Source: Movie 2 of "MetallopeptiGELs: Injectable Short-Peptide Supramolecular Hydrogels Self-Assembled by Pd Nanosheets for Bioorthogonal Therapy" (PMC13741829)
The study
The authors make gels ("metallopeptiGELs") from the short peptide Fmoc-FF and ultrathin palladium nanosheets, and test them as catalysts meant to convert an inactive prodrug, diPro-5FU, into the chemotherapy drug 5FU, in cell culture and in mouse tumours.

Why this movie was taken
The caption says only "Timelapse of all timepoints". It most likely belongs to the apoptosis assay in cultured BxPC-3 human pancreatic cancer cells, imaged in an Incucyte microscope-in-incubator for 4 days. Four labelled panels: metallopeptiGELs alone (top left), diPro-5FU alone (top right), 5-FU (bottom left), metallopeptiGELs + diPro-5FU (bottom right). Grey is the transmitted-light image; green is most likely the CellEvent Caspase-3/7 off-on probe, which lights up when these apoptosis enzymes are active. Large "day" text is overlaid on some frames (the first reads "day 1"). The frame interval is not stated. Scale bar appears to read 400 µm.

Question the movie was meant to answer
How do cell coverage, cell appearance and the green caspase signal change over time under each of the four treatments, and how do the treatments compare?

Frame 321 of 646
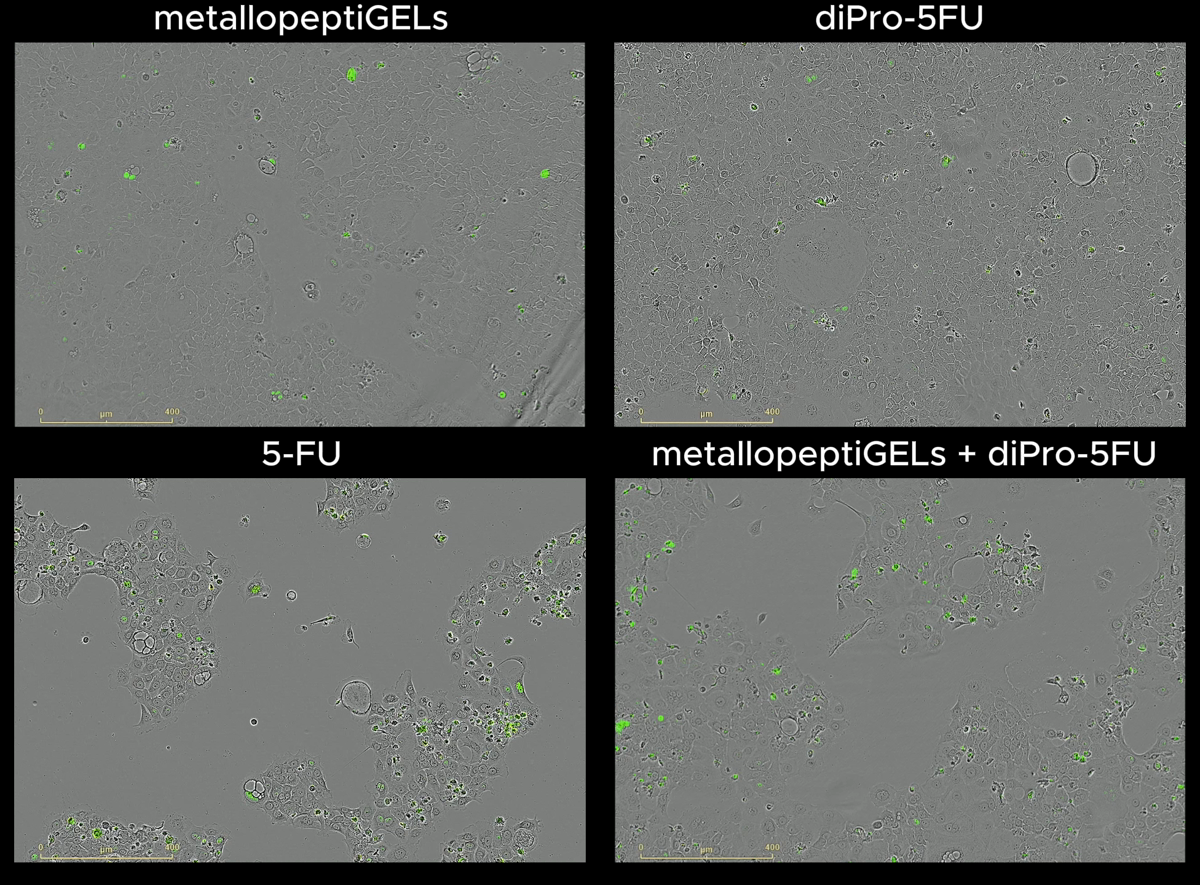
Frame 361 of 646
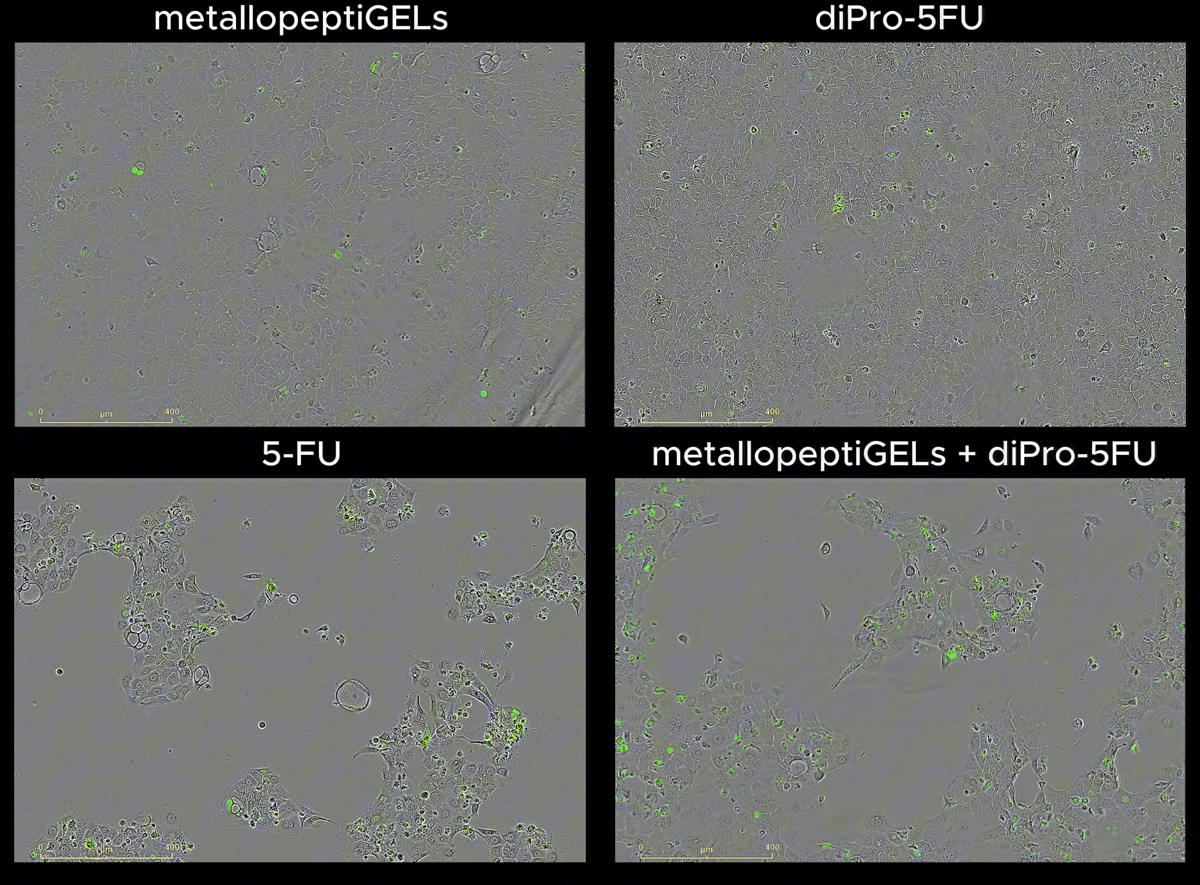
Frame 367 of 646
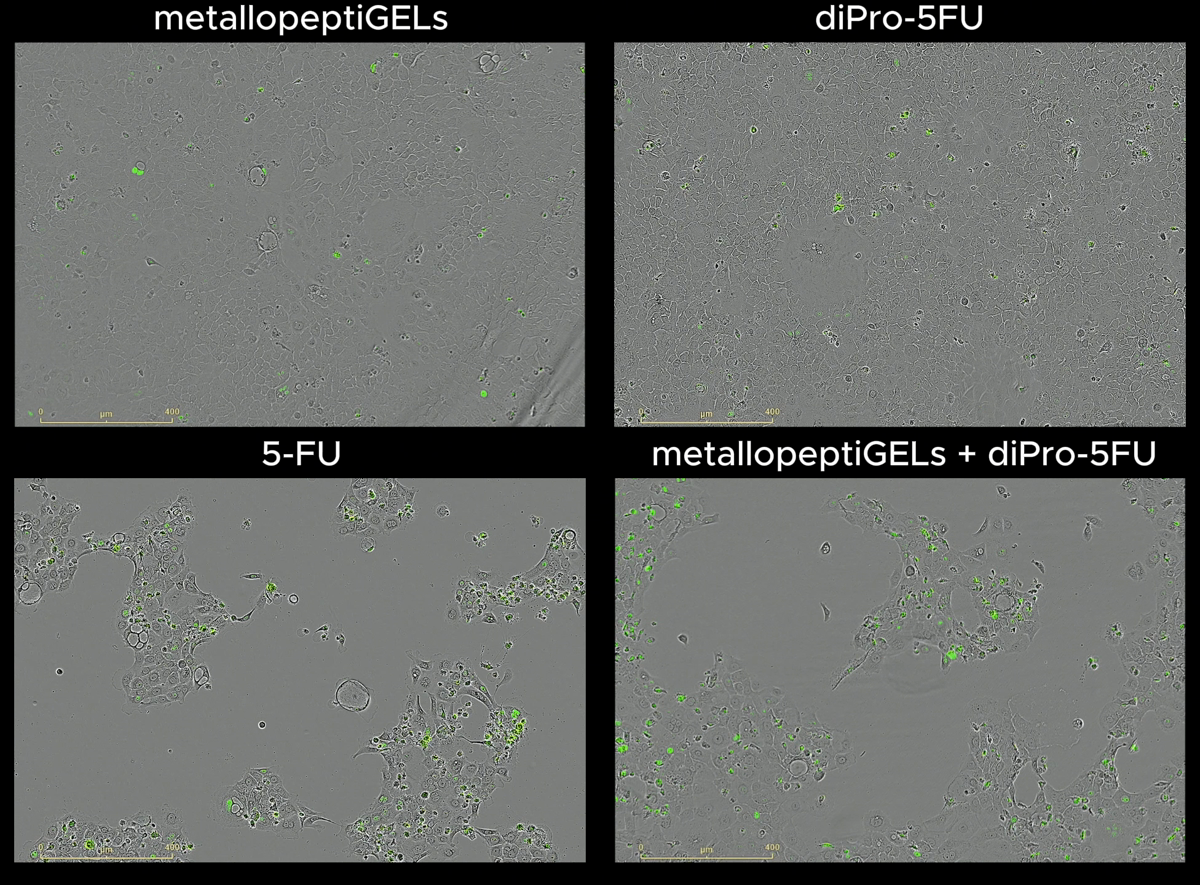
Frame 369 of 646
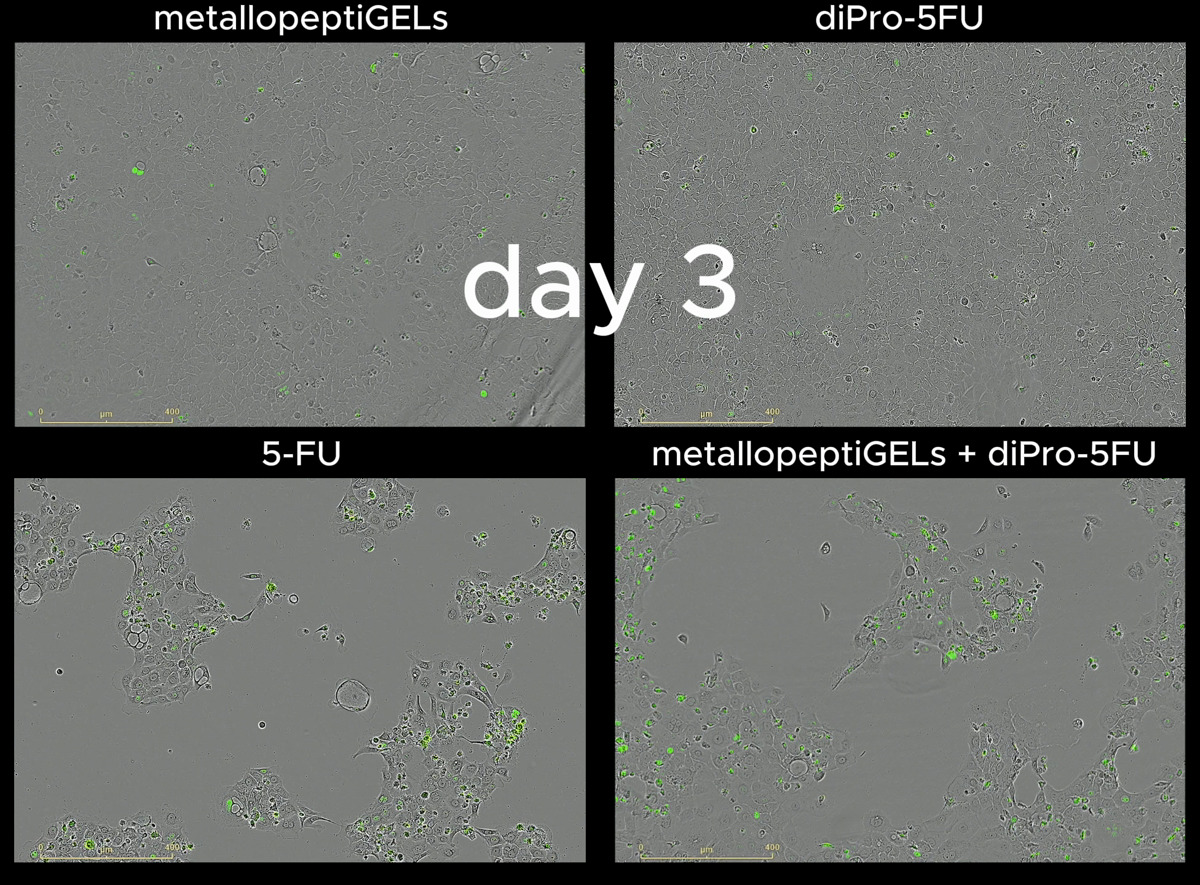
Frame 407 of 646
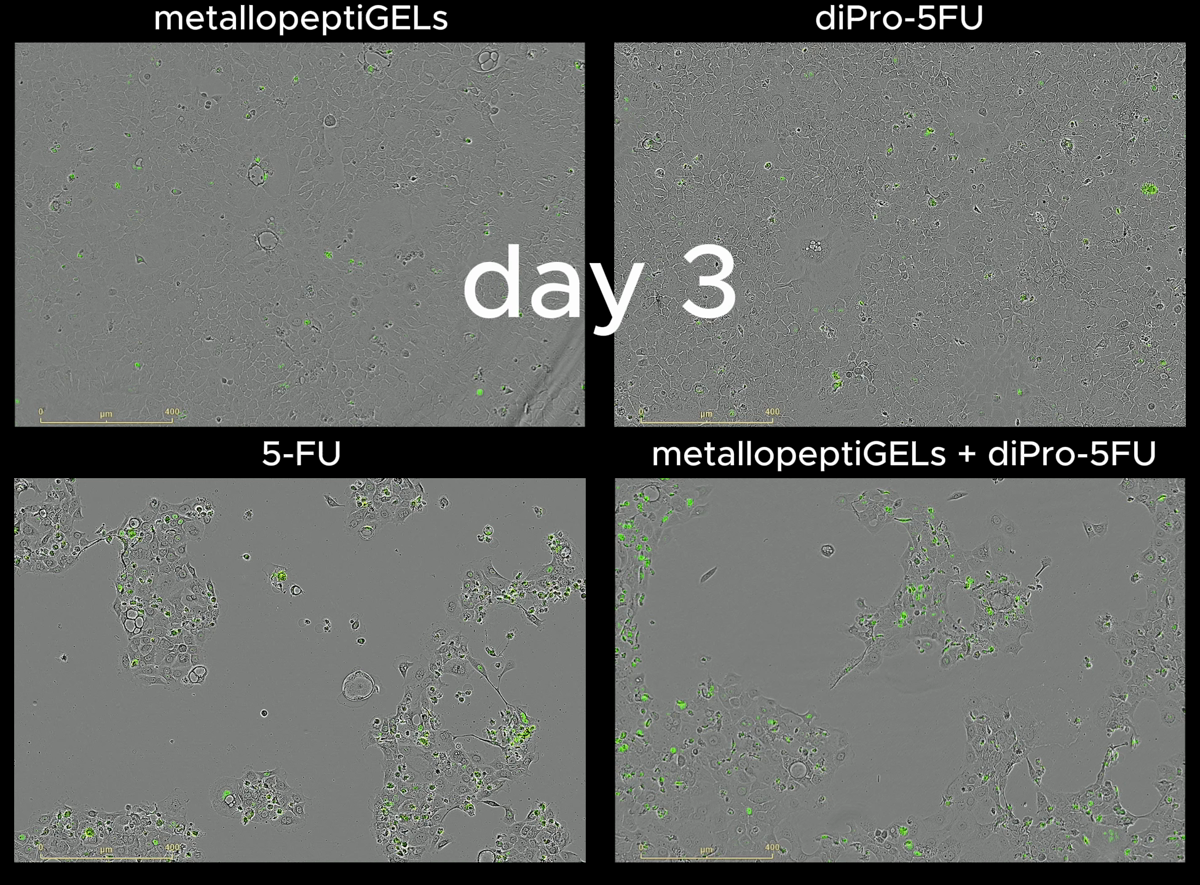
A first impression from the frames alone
The combination well shows more caspase-positive cells than 5FU itself, yet keeps more tissue attached. In the frames, the combination well carries the most caspase-positive spots from about day 3 on (my counts roughly 190 then 235, against about 70 then 110 in 5FU). The 5FU tissue nevertheless breaks up further. If palladium only supplied 5FU more slowly, a weaker copy of the 5FU well would be expected, not a stronger caspase signal. Possible explanations (inference): 5FU corpses have already dimmed or detached; gel retains probe-positive bodies; slow release holds cells longer in an attached caspase-active state; or gel, prodrug and deprotection by-products add a second stress. Only one field per well is shown, and starting cover differs.

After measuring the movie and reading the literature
More caspase glow than 5FU, one field only
In the one field shown per well, cells given gel plus prodrug begin to die later than cells given 5FU but then show about one and a half times as many caspase-glowing spots, a gap that one pair of wells cannot tell apart from differences between fields and viewing conditions.

Replicates, an empty insert, 5FU plus gel, and a 5FU dose series are all missing, so the cause cannot be settled here: each treatment is one field in one well.

What is seen: BxPC-3 cells given gel plus prodrug die later than those given 5FU, then show more caspase-positive spots. The movie is 22 images per well, each held for 30 frames, 4 h apart, with dye added 24 h after treatment. 5FU is ahead at 4 of 4 time points from frame 165 to 255. The combination is ahead at 13 of 13 from frame 285: 132 vs 237 at frame 405, 190 vs 294 at frame 645. The ratio over frames 435-645 is 1.52, tile range 1.04-2.19. The first reader's direction is right; the size is too large for counts. At the end, 100 of 318 phase bodies are green in 5FU and 170 of 263 in the combination.

My first suspicion was viewing conditions, as gel wells are imaged beneath an insert (Fig S4). The gel-only well does have brighter spots than the prodrug-only well, and a correction of 1.25-1.5 brings the ratio to 1.31-1.09 with ranges including 1. But combination and 5FU spots are equally bright until frame 255 and diverge only once death starts. A constant optical gain is thus unlikely to be the cause.

Two further ordinary accounts also came out against. The excess is already 1.58 before loose bodies enter the 5FU field in one step at frame 420, and stationary green spots rarely fade (2 of 20 in 5FU, 3 of 85 in combination). The step does matter for the claim of 'more tissue attached', which is fair by eye but unmeasured.

Still, the reasoning that slow 5FU must give a weaker copy is unsafe. About 17% 5FU was found after a day, at a higher prodrug dose (Fig S5), and BxPC-3 reportedly needs little generated 5FU (PMC4114543). A late but full response is expected. Starting cover also differs (48% vs 52-65%). Gel trapping is excluded, because the gel is in an insert; gel alone and prodrug alone reach confluence.

The authors call apoptosis equivalent from unquantified images (Fig S6; text). One field neither refutes this nor proves a different death mode; I give the latter, as an effect of ramped exposure, 17%.

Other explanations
A. A slower or lower 5FU exposure truly favours a caspase-positive, still-attached death (about 20%). For: late steep onset; 170/263 vs 100/318 bodies green; brighter spots appear only as death starts. Against: one field, ranges just touching or barely above 1, no dose or ramp series.
B. Field choice or starting density alone (about 15%). For: uneven tiles, 15-40 and 21-63 spots; n=1. Against: per-cover and per-body differences persist.
C. Second stress from prodrug intermediates or by-products on top of 5FU (about 8%). For: about 64% of the drug is not accounted for as 5FU or prodrug in Fig S5b. Against: gel alone and prodrug alone reach 99-100% cover; viability falls slightly less than with 5FU. No 5FU + gel arm.
D. Insert optics or display alone (about 6%). For: gel-only spots brighter; correction brings the range across 1. Against: combination/5FU brightness is about 1 until frame 255; clipped pixels are 0.2% vs 0%.
E. Gel holds probe-positive bodies (about 1%). Against: the gel sits in a transwell insert (Fig S4a).

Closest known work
Nearest: PMC13741829 (opened, source): the same wells, claims equivalent apoptosis; left as new is only the measured later onset and about 1.5-fold late spot excess in one field.
PMC4114543 (opened, passages): Pd resin + propargyl-5FU prodrugs, Incucyte confluence in HCT116 and viability in BxPC-3; BxPC-3 needs only low generated 5FU. Same: slowly made 5FU kills almost like 5FU. Differs: no caspase imaging in the passages read.
PMC4791259 (opened, passages): in HCT116, 10 uM 5FU for 48 h gives substantial apoptosis, as high doses do; slow apoptosis gains necrotic features. Same: lower 5FU can give apoptosis. Differs: other cells, no ramp or Pd.
PMC5253725 (opened, passages): cells pass from caspase activation to necrosis in 45 min-3 h and lose a soluble FRET probe. Differs: not the CellEvent dye; my dimming test did not support such loss here.
PMC6243040 (opened, passages): low etoposide gave less caspase-3 activation, the opposite direction.
PMC4365405, PMC6282958: abstracts only, related Pd prodrugs.

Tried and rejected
Fixed optical gain in gel wells: suggested by the gel-only well, not upheld over time in the combination. Corpse dimming in 5FU: not supported (2 of 20 stationary spots lost vs 3 of 85). The lower spot persistence in 5FU (0.54-0.79 vs 0.83-0.93 in the last 7 intervals) is therefore more likely drift, but this is inference. Loose-body step as the source of the excess: rejected, excess is 1.58 before it. G-minus-max counting: same direction, replaced by chroma. Noise-normalised cover: dropped because the noise floor differs. Clipping on halos: too small. Registration by phase correlation: no usable tracks. Per-well body thresholds: re-run with common thresholds 11, 13, 15.7, same result. Literature searches found no report of more caspase signal with Pd-released 5FU than with 5FU.

